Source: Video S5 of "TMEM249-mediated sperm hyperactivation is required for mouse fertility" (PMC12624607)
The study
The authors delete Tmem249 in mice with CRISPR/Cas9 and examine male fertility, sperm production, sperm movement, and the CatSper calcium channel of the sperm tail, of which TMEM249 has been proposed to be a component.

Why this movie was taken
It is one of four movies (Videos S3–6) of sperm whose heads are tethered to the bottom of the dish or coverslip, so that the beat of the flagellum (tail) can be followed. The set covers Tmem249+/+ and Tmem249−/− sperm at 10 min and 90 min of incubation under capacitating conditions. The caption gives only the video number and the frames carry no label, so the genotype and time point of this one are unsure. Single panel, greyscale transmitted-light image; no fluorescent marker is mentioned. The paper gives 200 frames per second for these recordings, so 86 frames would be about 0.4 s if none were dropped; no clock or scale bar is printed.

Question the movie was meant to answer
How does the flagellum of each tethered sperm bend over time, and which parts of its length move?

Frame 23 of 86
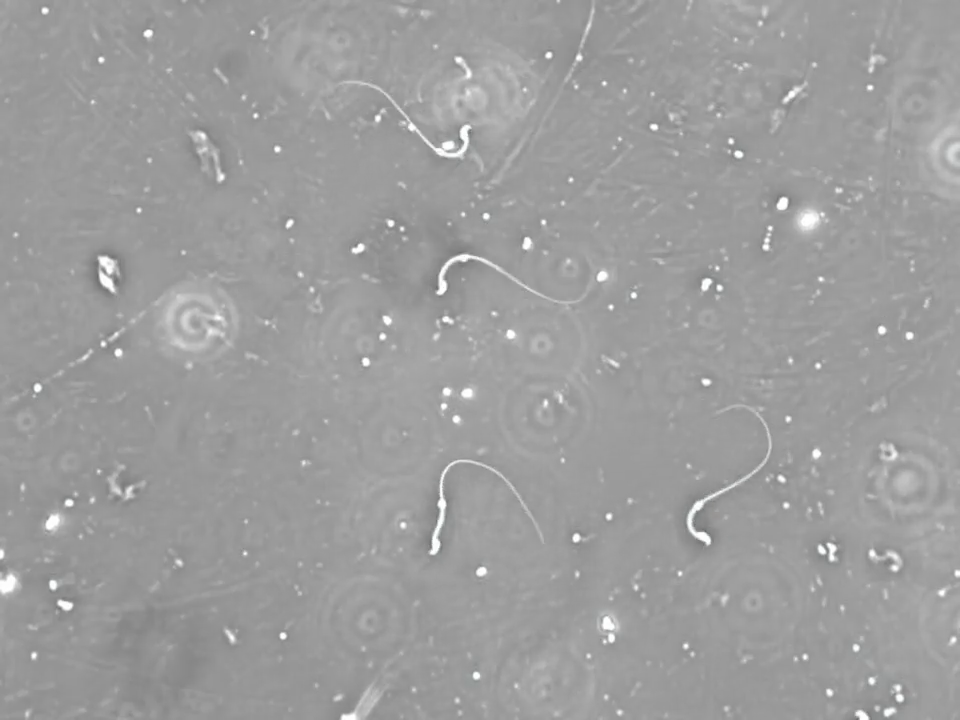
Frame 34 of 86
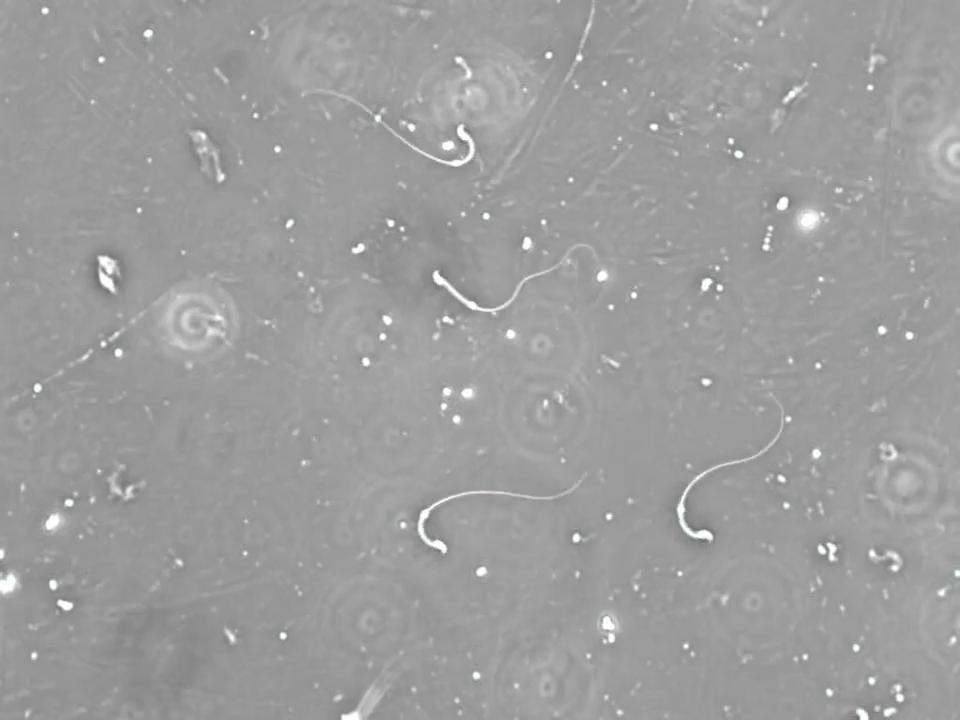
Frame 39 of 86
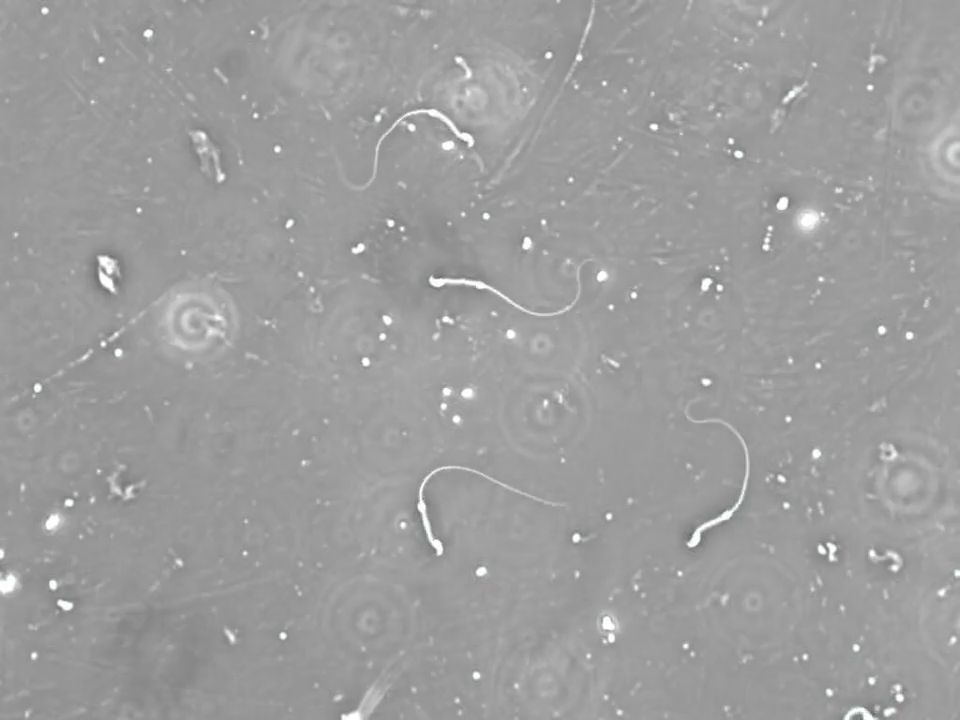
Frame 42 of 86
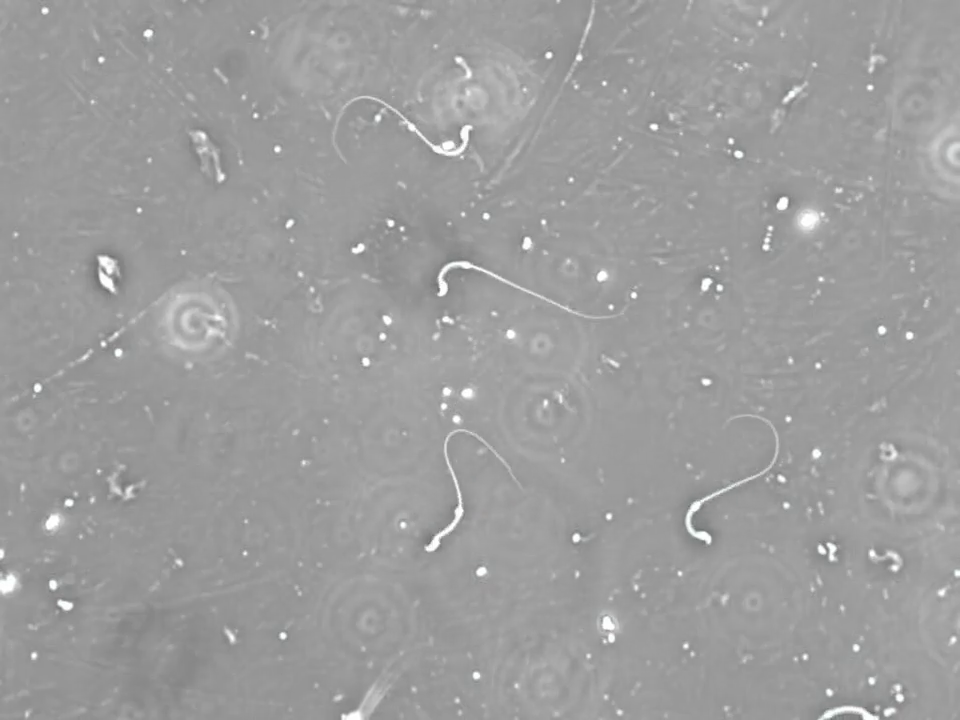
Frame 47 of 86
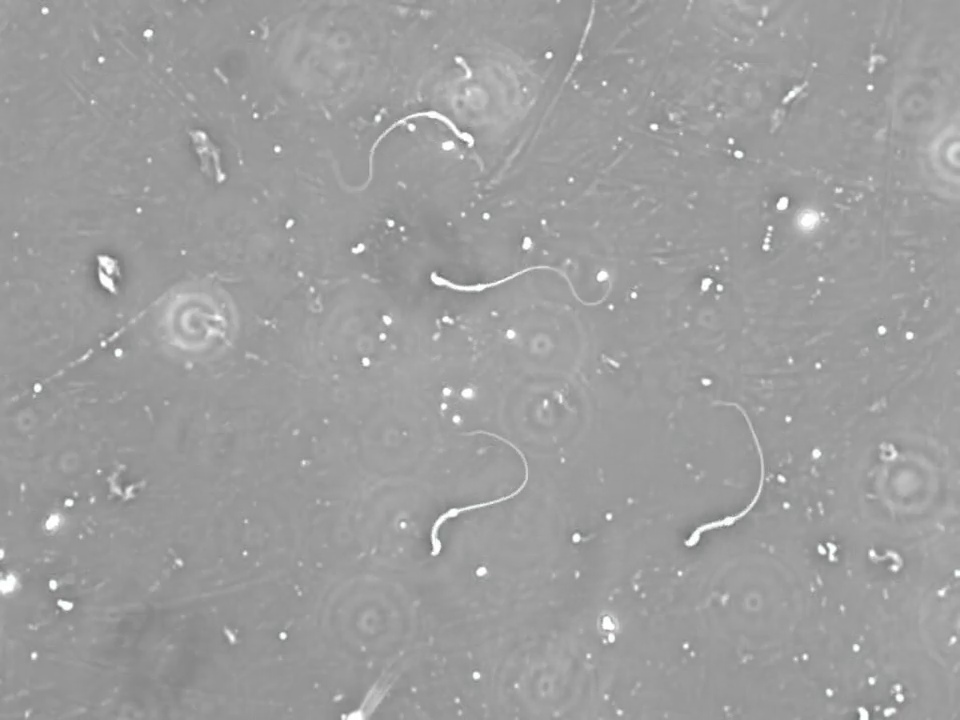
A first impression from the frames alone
The two bend directions use different places: one curls the midpiece, the other folds at the junction. Seen: bends in the clockwise sense (reading head to tail) spread along the midpiece as a smooth curl (lower-left 10-18, 34; right-hand 32, 49, 78; central 42, 51). Opposite bends often leave the midpiece nearly straight or weakly curved and turn sharply at or just beyond the junction swelling (lower-left 25, 61, 76; right-hand 13, 20, 37; central 20, 34). Inference: the asymmetry may concern where each dynein side can bend the tail as well as for how long. Midpiece stiffness could depend on direction, or the annulus/droplet region could act as a one-way hinge. Established: annulus defects in other mouse mutants cause sharp bends at this junction, so location matters for judging sperm quality. The notes describe lopsided depth and timing but not this split.

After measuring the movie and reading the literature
Mouse sperm midpiece curls harder one way
In all four tethered mouse sperm traced in this movie the front of the tail bends about 1.7 times more strongly away from the hook of the head than toward it, but the weaker bend passes smoothly through the midpiece-principal piece junction and shows no convincing fold there.

A mouse sperm tail has a thick, mitochondria-wrapped midpiece joined to a thinner principal piece at the annulus, seen here at a bright swelling. The first reader proposed that one bend direction curls the midpiece while the other folds the tail at this junction, perhaps through a one-way hinge. I traced four tethered cells in Video S5 and measured curvature relative to the swelling.

The first half is real in 4 of 4 cells. The distal midpiece bends 45 to 56 degrees over 15 pixels clockwise and 27 to 32 the other way. By the head shape the strong direction is away from the hook.

The second half fails as stated. Junction bends are nearly equal in the two directions (22 to 35 against 20 to 31 degrees); the weaker, pro-hook bend is larger there in only one cell, by 4 degrees. Curvature at the swelling does not exceed its flanks during pro-hook bends in 3 of 4 cells. In the fourth, the right-hand cell, it does, by 0.27 degrees per pixel, which equals what the same code returns for a synthetic tail without a hinge. That cell does differ by direction at the swelling, which counts for the first reader; a hinge smaller than about 10 degrees cannot be excluded. Peak position also differs by sign: strong anti-hook bends peak in the midpiece, while pro-hook bends peak there or, in 25 to 44% of frames, beyond the junction, but rarely at it (3 to 19%).

Bends in midpiece, junction and principal piece rise and fall together within one frame (correlations 0.78 to 0.93), as a wave passing through would do. The reader's corner probably reflects the swelling and frames taken at different phases (inference).

Why the midpiece is unequal is untested. A standing curvature fits two cells; the central cell argues against it, with brief large anti-hook curls on a mean near zero, and the top cell, partly spoiled by debris, is weak. Stiffness or dynein side cannot be judged from shape.

The midpiece bias repeats in 4 of 4 readable S3 cells, weakly in 3 of 3 S6 cells, and not in the one readable S4 cell. I make no genotype claim; S5 as wild type at 90 minutes is inferred from Fig 1J.

The source paper shows lopsided overlays without analysing direction, and its supplementary figures do not address it. The asymmetry is known: tethered mouse sperm are on average anti-hook in the midpiece and pro-hook beyond (PMC8159377), and capacitated sperm show both midpiece bends (PMC3854790). The finding is ordinary, and the hinge is not supported.

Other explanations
(1) One-way hinge at annulus or droplet: needs excess curvature at the swelling for negative bends. Absent in 3 of 4 cells; the fourth equals the synthetic no-hinge baseline. A hinge under about 10 deg is not excluded. About 0.05.
(2) True direction-dependent bending (stiffness or dynein side): compatible with the central and perhaps top cell, where asymmetry survives mean subtraction. Cannot be separated from unequal active bending without force data. About 0.3 as a contributor to the midpiece asymmetry.
(3) Swelling seen as a corner: plausible contributor to the impression, not tested separately. About 0.4.
(4) Selection of still frames at different phases: 5 of the 8 positive frames named bend 46-57 deg or close to the cell maximum, and negative frames were taken as the bend lay across midpiece and junction. About 0.6 as a contributor to the impression.
(5) Fixed head-neck angle inflating the anti-hook value: reduced by starting 22 px before the junction, not removed entirely.

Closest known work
Nearest: PMC8159377 (passages opened; head-tethered mouse sperm). Same: time-averaged tail is concave anti-hook in the midpiece and pro-hook in the principal piece in most samples; the bias is stated not to be uniform along the flagellum; cites Woolley 2003 for stronger ventral bending at the neck. Differs: mean shape, not extreme bends by direction; different mutant; no junction hinge test in the passages read.
PMC3854790 (passages opened): pro-hook and anti-hook midpiece bending, strongly asymmetric in capacitated wild-type mouse sperm; anti-hook enhanced in Cris mutants. Differs: wild-type cells switch between both.
PMC4354980 (passages opened): extreme proximal curvature in hyperactivated mouse sperm.
PMC10055175 (passages opened): Tmem249/CATSPERθ-null sperm; wild type gains asymmetric, larger beats after capacitation.
PMC12218091 (passages opened): curvature kymographs by side of the head hook.
PMC10453820 and PMC11648301 (annulus): search hits only, not opened.
Left as new: only the near-equality of the two directions at the junction while the midpiece is unequal, in four cells; a detail, and a negative one for the hinge.

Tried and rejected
Junction fold tested by smoothing of 2, 3 and 4 px, equal arc windows, peak location, and excess over flanks with synthetic hinges of 0-40 deg: no consistent fold; the small-hinge response is not monotonic below 10 deg (0.27, 0.02, 0.49), which sets the limit. A pure standing offset as the general cause was tested and dropped for 2 of 4 cells. Wider midpiece windows (from -33 px) gave 95th percentiles of +76 to +101 deg but include the head-neck angle and were not used. Spinning S4 cells were not traced. Cells S3 a, S3 e and S4 b have unreadable hooks and were left out of the direction counts. No frozen frames in the main movie; repeated frames in S3, S4 and S6 were removed. Force, stiffness and annulus-marker tests cannot be run on these data.

